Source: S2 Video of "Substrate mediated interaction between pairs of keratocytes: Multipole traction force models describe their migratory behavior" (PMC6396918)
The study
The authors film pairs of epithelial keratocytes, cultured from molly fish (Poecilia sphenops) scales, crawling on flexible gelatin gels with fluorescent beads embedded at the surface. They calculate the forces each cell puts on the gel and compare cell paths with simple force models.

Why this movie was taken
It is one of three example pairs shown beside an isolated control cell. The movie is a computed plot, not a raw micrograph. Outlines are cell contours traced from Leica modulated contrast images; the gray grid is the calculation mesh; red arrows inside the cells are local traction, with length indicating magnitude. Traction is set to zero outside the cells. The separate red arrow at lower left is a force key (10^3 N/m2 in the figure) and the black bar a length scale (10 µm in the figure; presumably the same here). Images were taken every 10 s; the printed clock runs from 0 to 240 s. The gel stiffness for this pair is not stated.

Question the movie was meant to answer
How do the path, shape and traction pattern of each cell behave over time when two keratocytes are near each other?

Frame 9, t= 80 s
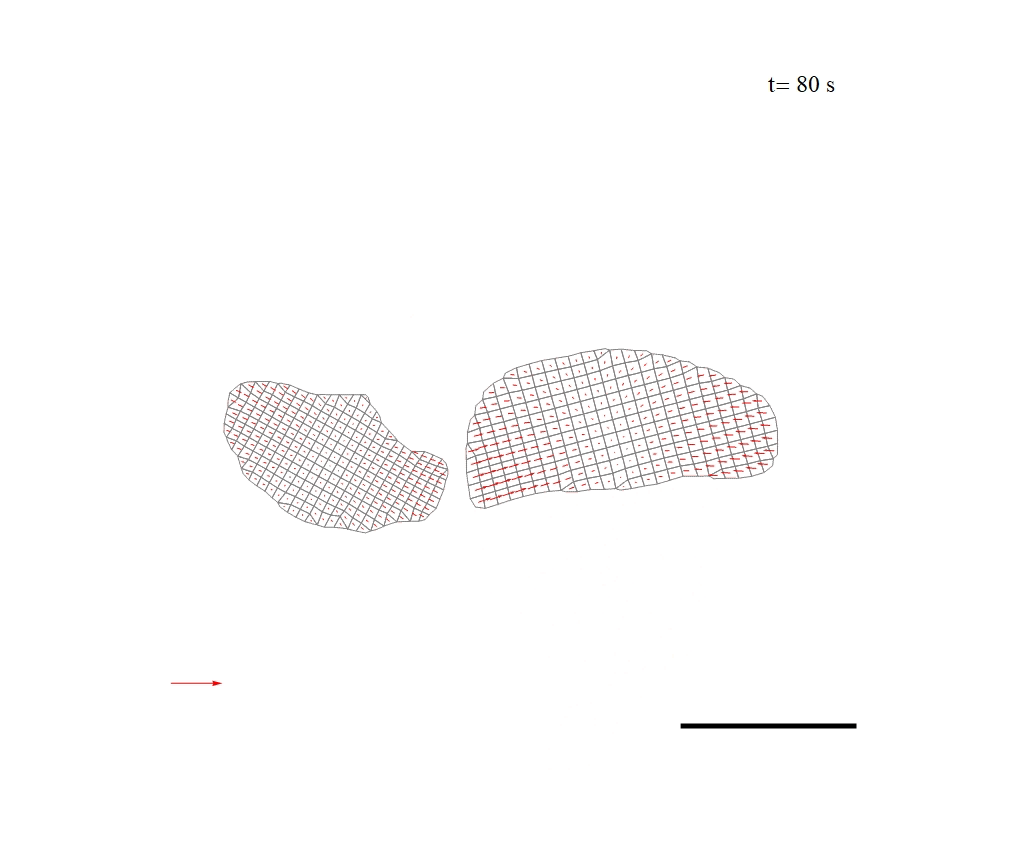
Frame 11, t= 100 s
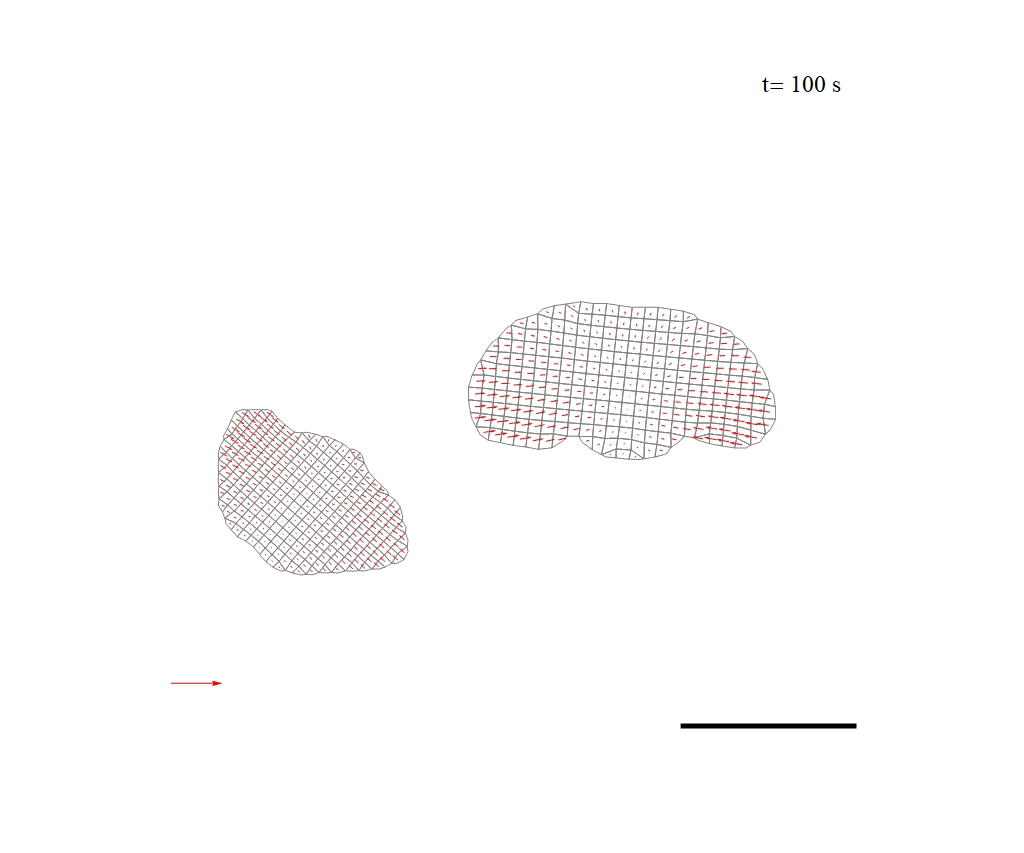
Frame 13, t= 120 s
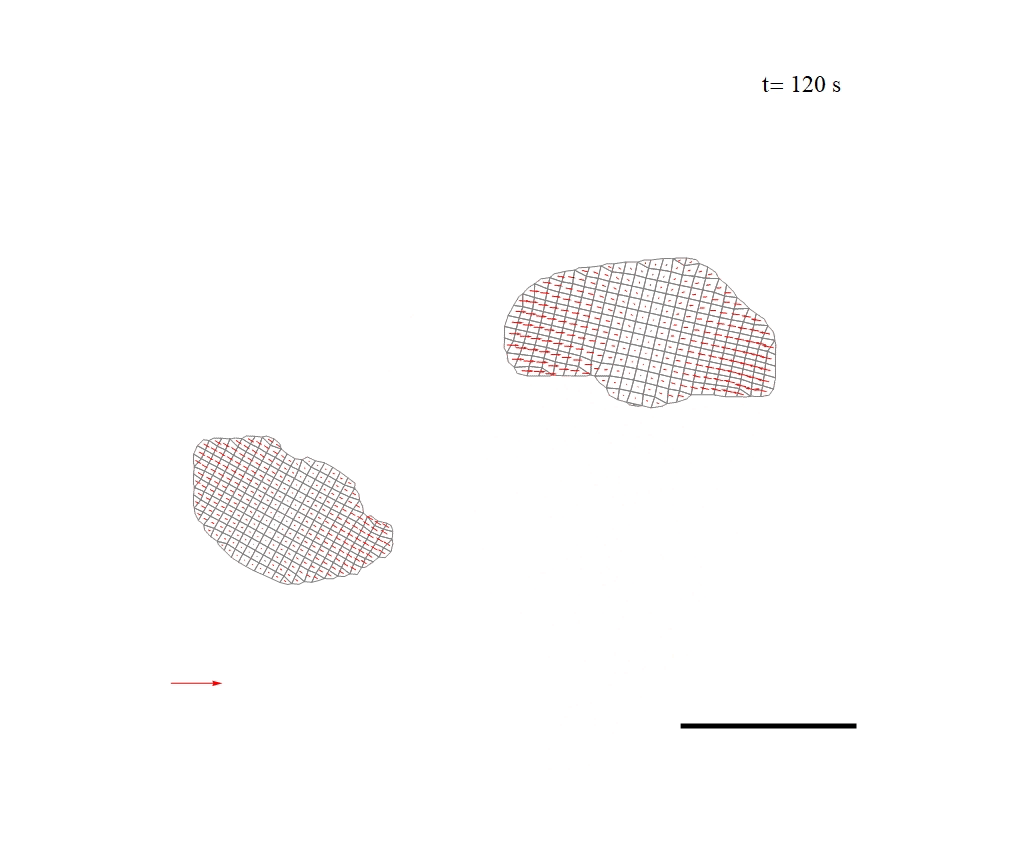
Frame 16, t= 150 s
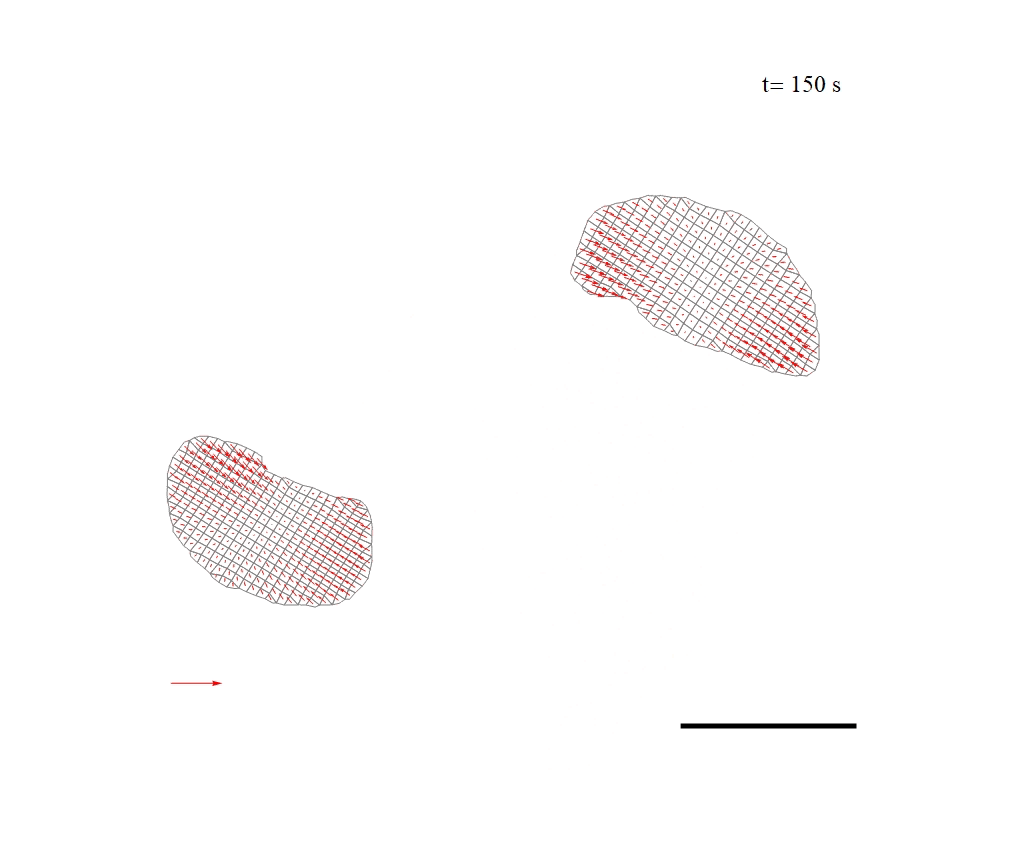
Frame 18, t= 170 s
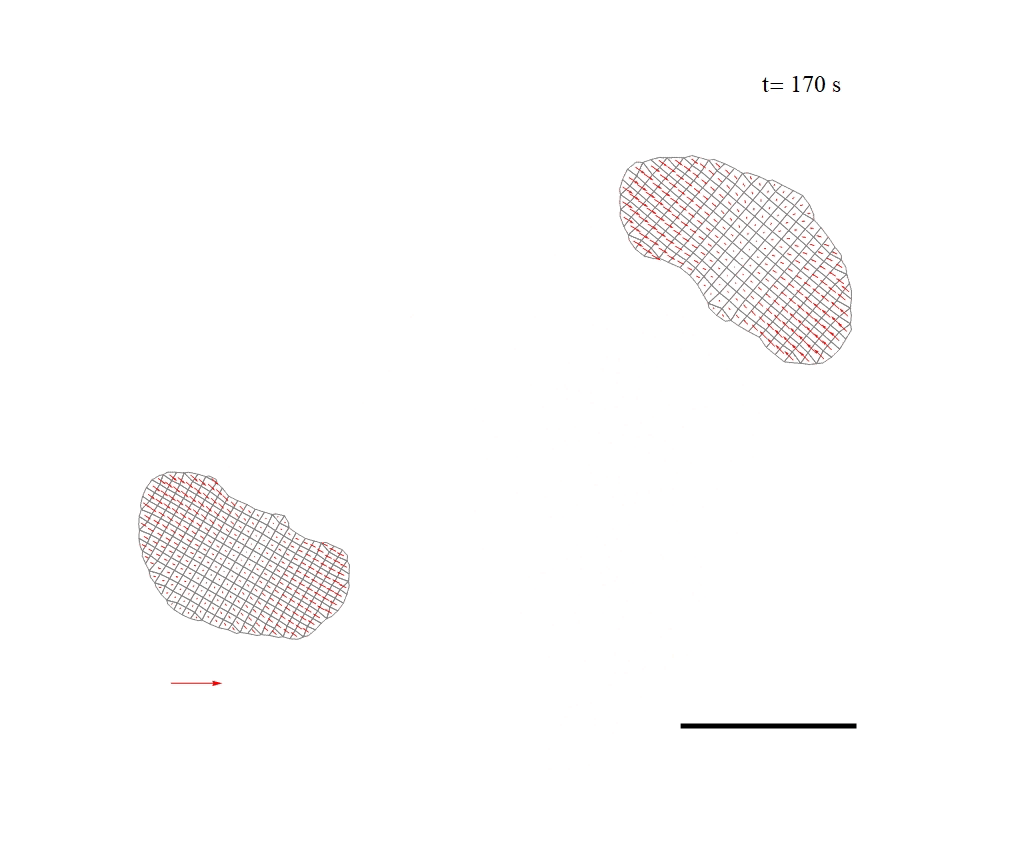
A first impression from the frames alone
The smaller cell's trailing corner appears to swap sides about every 30 s. Seen: a lobe, hook or sharpened corner trails on the near flank at 80-90 and 120-130 s, on the outer flank at 140-160 s, near at 170-190 s, outer at 210-220 s and near again at 240 s. The notes treat these as separate late releases and call the 170-200 s stepping a single cycle. Read as a series from 120 s, they make about two alternating cycles of roughly 55-60 s. Established: the notes cite oscillating rear retraction in solitary keratocytes. Inference: left and right rear adhesions may load and release out of phase, like a two-legged gait.

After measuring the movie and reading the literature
Alternating rear corners suggested, but not established
In one fish skin cell passing another, the two rear corners do form lobes and one side is sometimes plainer than the other, but most measurements do not show a regular left-right swap every 30 seconds, and the hand-traced outlines are too coarse to exclude a weak one.

Tests that could not be run come first: no raw images exist to retrace the outlines, and the plots cannot show adhesions loading or releasing. The proposed two-legged gait is therefore untested as a mechanism; only outlines are seen. The claim concerns one cell and about two cycles.

A keratocyte crawls with a broad front and two rear corners that stick and let go. If they let go in turn, the cell would waddle. I segmented the smaller cell in 25 of 25 frames and followed both corners in its own frame.

Some of the observation holds. A near-side hook at 80-90 s, a sharper outer corner at 210-220 s and a near hook at 240 s are plain, and the side of deeper rear concavity agrees with the reader in 10 of 13 labelled frames. That is p 0.04 by permutation but 0.18 when the series' own autocorrelation is kept, and the labels came from the same outlines. In the middle stretch that carries the rhythm, 120-190 s, it agrees in 5 of 8. The other two measures, rear position and lobe area, agree in only 4 of 13.

The refutation test named in advance was absence of anti-phase. Concavity at the two corners moves together (+0.42 to +0.52). Rear position and lobe area are positive with simple detrending, but turn weakly negative once cell area is removed (-0.13 and -0.30), and high-passed rear position reaches -0.34; none is significant. Anti-phase is thus not shown, and not excluded: the method recovers an artificial 7 px alternation in 60 of 60 trials but 3 px in only 19.

A 60 s component in rear offset appears in 2 of 7 cells: this one, where it fails when the period is left free (p 0.27), and the isolated cell of S4, where it passes (p 0.008-0.015) but weakens with another heading. A 60 s concavity alternation appears in 0 of 7. High-passed rear positions are negatively correlated in 8 of 9 tracks, significantly in 2, which goes against my reading, although centring on the centroid may contribute.

Outlines were hand polygons with a spline every 10 s, about three drawings per claimed phase. I favour irregular rear reshaping (55%) over weak true alternation (30%). The latter would be familiar: PMC3086868, which I opened, cites a 2010 'bipedal' keratocyte paper for oscillating rear retraction; I know that paper's left-right result only from memory. Nothing points to the neighbour as cause. The source paper's Figs 1-3 and appendix do not plot corner positions.

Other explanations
1. Genuine out-of-phase rear retraction ('bipedal' motion), weak and under-sampled: about 30%. For: 10 of 13 concavity labels; rear-offset autocorrelation 0.39 at 60 s; lateral centroid wobble, best period 65 s (corrected p 0.087); in S4 a 60 s rear offset, 55 s lateral wobble (p 0.037) and no front rhythm (p 0.98). Against: concavity is in phase; rear position has the opposite side to the claim at 120, 130, 180 and 240 s (+6, +9, +18, +8 px, outer further back) and at 150 s (-15 px, near further back); not robust to the axis definition.

2. Rotation jitter of the outline: about 10% as the whole cause. For: raw axis angles of 128 and 126 deg at 160 and 180 s accompany outer-trailing offsets; rear-front asymmetry correlation 0.3-0.4 with velocity heading. Against: about zero with the smoothed body axis.

3. An effect of the neighbouring cell: about 5%. The strongest 60 s signal is in the isolated cell; gel stiffness was not matched.

Repeated or spliced frames were not seen. Tests that could not be run: independent retracing, adhesion loading and release, and faster filming; raw images are not supplied.

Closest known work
PMC3086868 (Barnhart 2011; passages opened) is the nearest paper opened. It cites 'Bipedal locomotion in crawling cells' for oscillatory retraction of the trailing edge in keratocytes, and itself reports 100-400 s leading-edge oscillations on high adhesion with left-right shape asymmetry. Same: oscillating keratocyte shape. Differs: front, not rear; longer period.
Barnhart 2010 (the bipedal paper): not opened and not returned by five searches. From memory it reports left and right rear retraction out of phase in solitary keratocytes, i.e. the claimed mechanism.
PMC6050267 (passages opened): rear retraction needs both stress-fibre ends to detach; no alternation in the passages seen.
PMC6396918 (source, opened): no corner analysis.
Left as new: nothing established; at most the same behaviour in one cell of a pair.

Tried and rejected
A velocity-heading offset had a constant bias and was replaced by a smoothed body axis. A first statistics run gave no output and was rewritten. My first draft took the positive correlations as a clean failure of anti-phase; a check showed that only concavity stays positive when area and slow trends are removed, so the verdict was narrowed from 'alternation refuted' to 'alternation not established'. The traction proxy showed no rhythm. In the larger cell, a 95 s component with velocity heading (p 0.017-0.09) vanished with the body axis.

